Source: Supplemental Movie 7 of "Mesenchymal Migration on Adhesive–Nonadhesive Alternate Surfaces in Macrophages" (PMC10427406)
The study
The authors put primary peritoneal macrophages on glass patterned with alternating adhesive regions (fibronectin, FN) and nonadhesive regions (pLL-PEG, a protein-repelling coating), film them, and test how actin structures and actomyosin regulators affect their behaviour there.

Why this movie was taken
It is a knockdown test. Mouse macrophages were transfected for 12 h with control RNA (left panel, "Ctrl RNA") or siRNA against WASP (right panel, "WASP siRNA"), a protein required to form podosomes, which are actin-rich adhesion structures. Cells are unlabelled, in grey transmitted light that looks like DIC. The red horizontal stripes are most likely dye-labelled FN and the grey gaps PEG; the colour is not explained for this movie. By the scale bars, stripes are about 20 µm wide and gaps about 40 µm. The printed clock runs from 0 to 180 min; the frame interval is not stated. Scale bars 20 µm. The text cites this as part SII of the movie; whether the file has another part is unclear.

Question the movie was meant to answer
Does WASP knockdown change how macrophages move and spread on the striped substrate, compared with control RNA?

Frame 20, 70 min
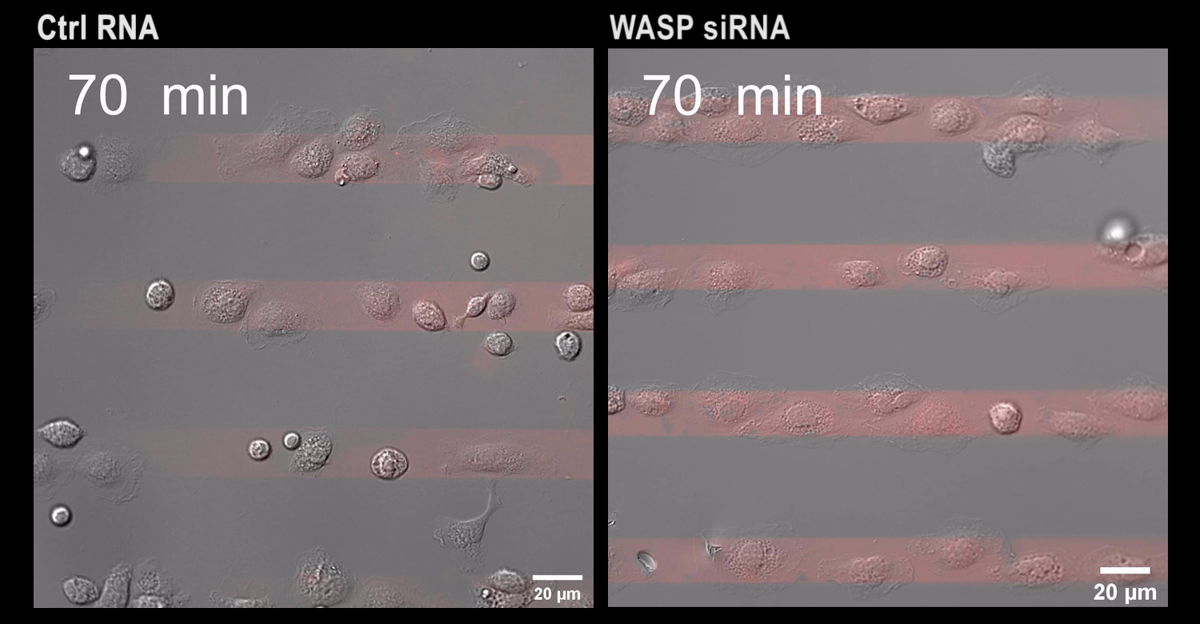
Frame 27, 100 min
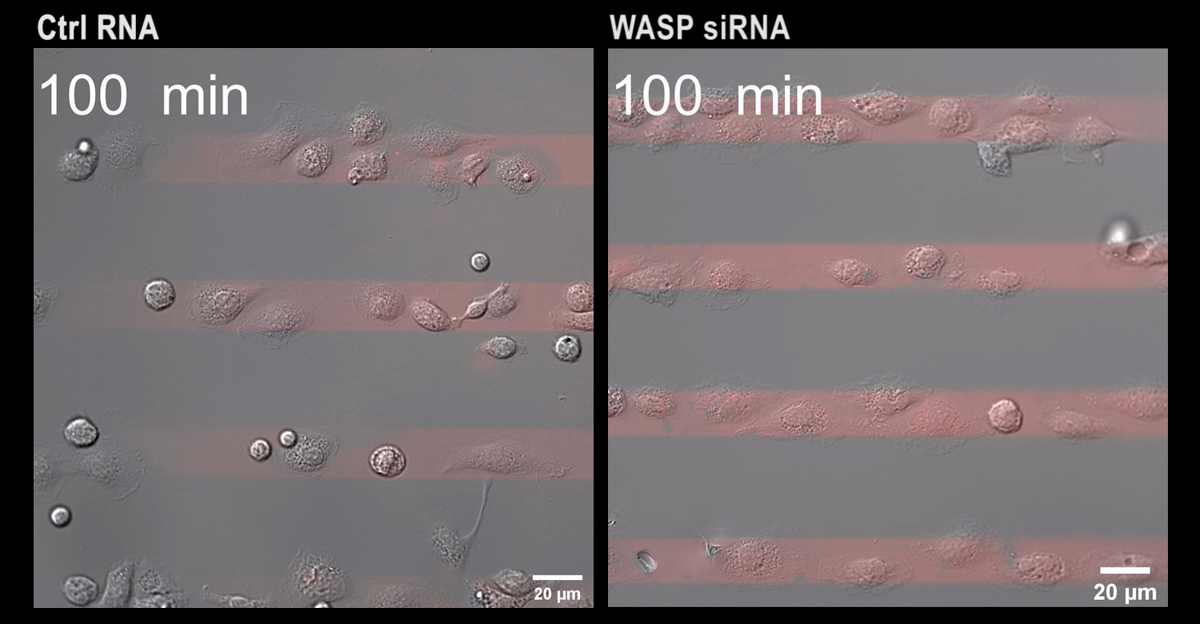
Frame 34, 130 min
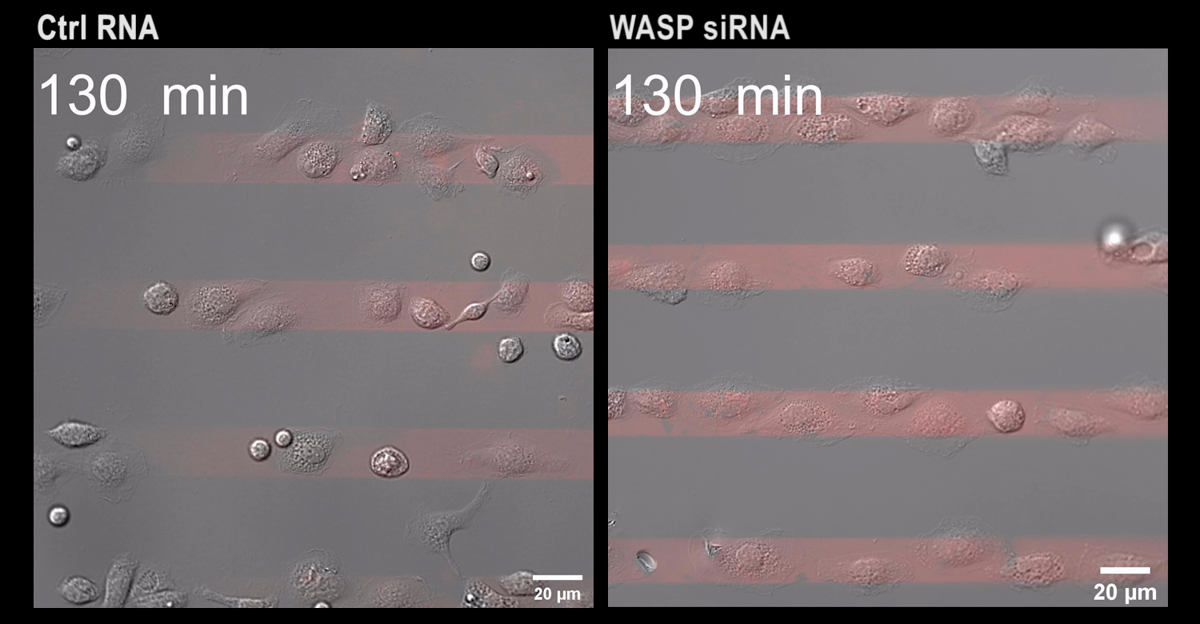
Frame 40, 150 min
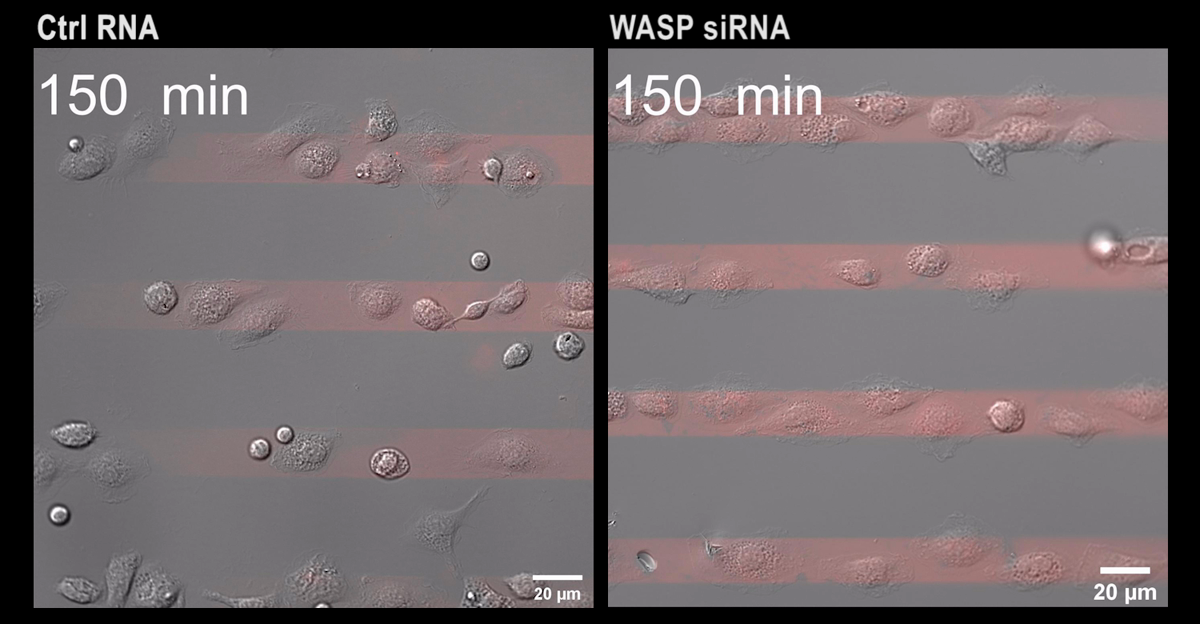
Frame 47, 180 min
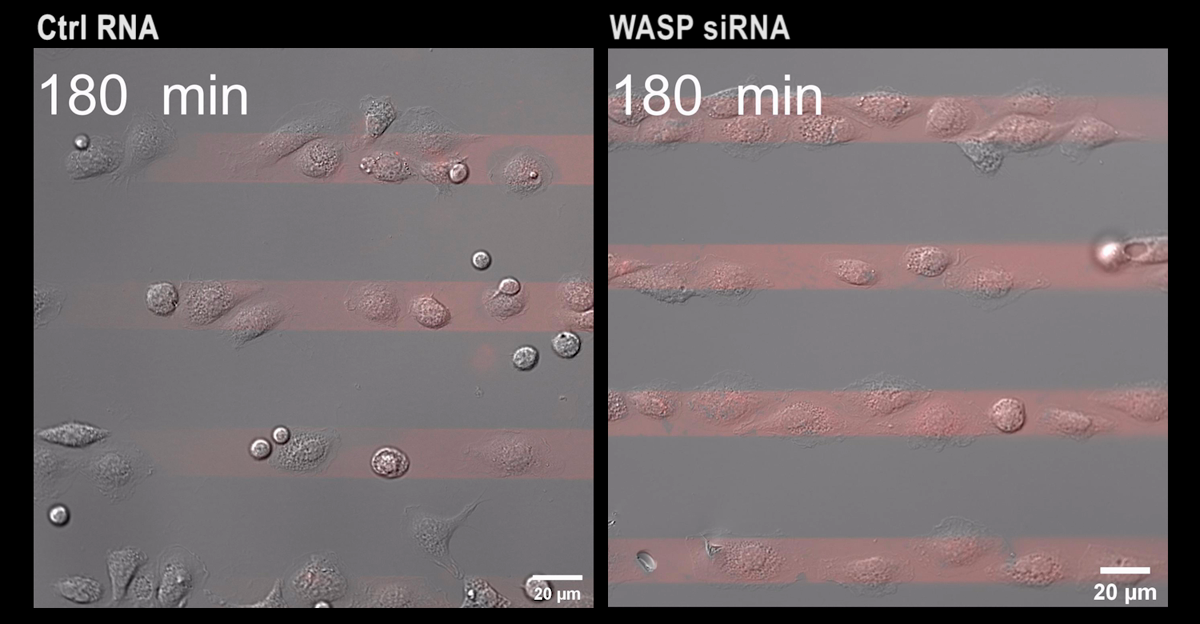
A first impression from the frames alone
A control cell contacts the next stripe and later loses its original attachment, but its body stays in mid-gap. Seen: the cell reaches the next stripe at about 90 min while its tail still ends on the first. From 110 min the body draws back and leaves a thin process on the far stripe. By about 150 min the process toward the original stripe ends short of it. The body stays mid-gap to 180 min. Established: migrating cells usually advance when front traction exceeds rear adhesion. Inference: rear release is not the only limit. The far contact may bear too little force, the resident cell there may block landing, or the body may hold onto PEG, perhaps through protein it deposited. That would make reaching and committing to a new stripe separate steps.

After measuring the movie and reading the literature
A macrophage reaches the next strip but stays mid-gap
One control macrophage (1 cell, one movie) stretched across a non-sticky gap, drew back and stayed mid-gap while its original tail shortened; the study's own state chart already includes cells that reach the next strip and go back, and the movie cannot show why this one did not cross.

The tests that could show a separate commitment step could not be run here: there is one cell, no actin, adhesion or force signal, and no set of landings to compare. The one test I could add went against my own first explanation.

Macrophages on this pattern creep off a fibronectin (FN) stripe, stretch over a PEG gap and sometimes reach the next stripe. The first reader saw one control cell reach, draw back and later lose its original contact. For that cell the movement is real. The movie has 19 distinct images 10 min apart and no drift in the frames sampled. The body was 18% across at the start, 65% at 90 min, 52-58% at 100-120 min and 54-59% from 130 to 180 min. The upper process touched the first stripe's border zone until 140 min, then ended 2.9, 3.7, 2.9 and 8.6 um short. Contact with the far stripe is less certain: the front edge was detected 1.2 um short of it at 90 min.

The lower process ends at a notch in the FN label, at PEG level from the start. I first took this for missing FN. But a resident cell already covers 59-77% of the notch up to 100 min, and elsewhere in the panel cells sit in line with the stripes where no label is visible. Missing label therefore does not show missing FN. Occupancy, missing FN and slow release all remain possible. In Movie 1 one cell lands on labelled, unoccupied FN and moves its body there before its tail lets go. That is one cell against one, and it does not separate label from occupancy.

The general idea is already in the source paper. Fig 1E separates 'connected to another FN region' from 'migration completed', draws an arrow back to 'extend on PEG', and shows at least one of 60 rows doing so. The figure for this knockdown, Fig S4C, plots only the fraction extending. A review describes probing across gaps and moving to the side that adheres best.

One loose end remains. The paper reports rounding 11.9 +/- 5.8 min after FN loss, and one detached cell in Movie 1 rounds. This cell stays spread for at least 30 min after its upper process falls short. The ordinary reading is that its lower process still holds something: labelled patch, unlabelled FN, or the neighbour. What is left as new is an anecdote about one cell.

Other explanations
1. Missing FN at the landing site (about 25%; lowered from 65%). For: the notch is at PEG level from 0 min. Against: a cell is already spread in the notch, and cells line up on stripe rows where label is at PEG level, so absent label does not show absent FN; macrophages can also spread on PEG in this assay.
2. Slow release cut off by the end of the movie (about 25%). For: the upper process was still shortening at 180 min; Fig 1E shows connected bars lasting up to about 2 h, read by eye. Against: no net body progress for 50 min.
3. Body held on PEG by podosomes or deposited protein as the main cause (about 10%). For: the paper reports podosome adhesion to PEG. Against: it also reports rounding 11.9 +/- 5.8 min after FN loss; no actin or protein label here.
4. Artefact of drift or repeated frames (under 1%): a check.

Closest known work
Nearest: PMC10427406 (opened, source): same cells and pattern; reports connecting and then reverting (Fig 1E). Left over: a single cell whose original contact shortens away while its body stays spread mid-gap.
PMC11062138 (opened, passages): review; cells facing a non-adhesive gap probe the far side by filopodia and prefer the direction where they adhere most stably (citing Caballero 2014, Schreiber 2016). Same principle; other cells and geometry.
PMC7511357 (opened, passages): T-Plastin helps protrusions bridge micron-scale ECM gaps on micropatterns; failed landing not found in the passages read.
PMC12392504 (abstract only): hopping or settling on two adhesive islands joined by an adhesive bridge.

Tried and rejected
My first reading, a failed landing on a hole in the FN, was tested and weakened: the notch is covered by a resident cell, and cells sit on stripe rows without visible label. I also withdraw the statement that resident cells generally do not exclude others; it was never counted. Whole-cell thresholding broke the thin processes and gave false upper tips at 110, 130-180 min; row-wise contrast replaced it for the upper tip. Row-wise contrast failed for the lower tip (it picked up the resident cell and missed the process at 120 min), so that tip is placed by eye. A cell in Movie 1 that seemed to stay spread off its stripe still reached it until shortly before it rounded.

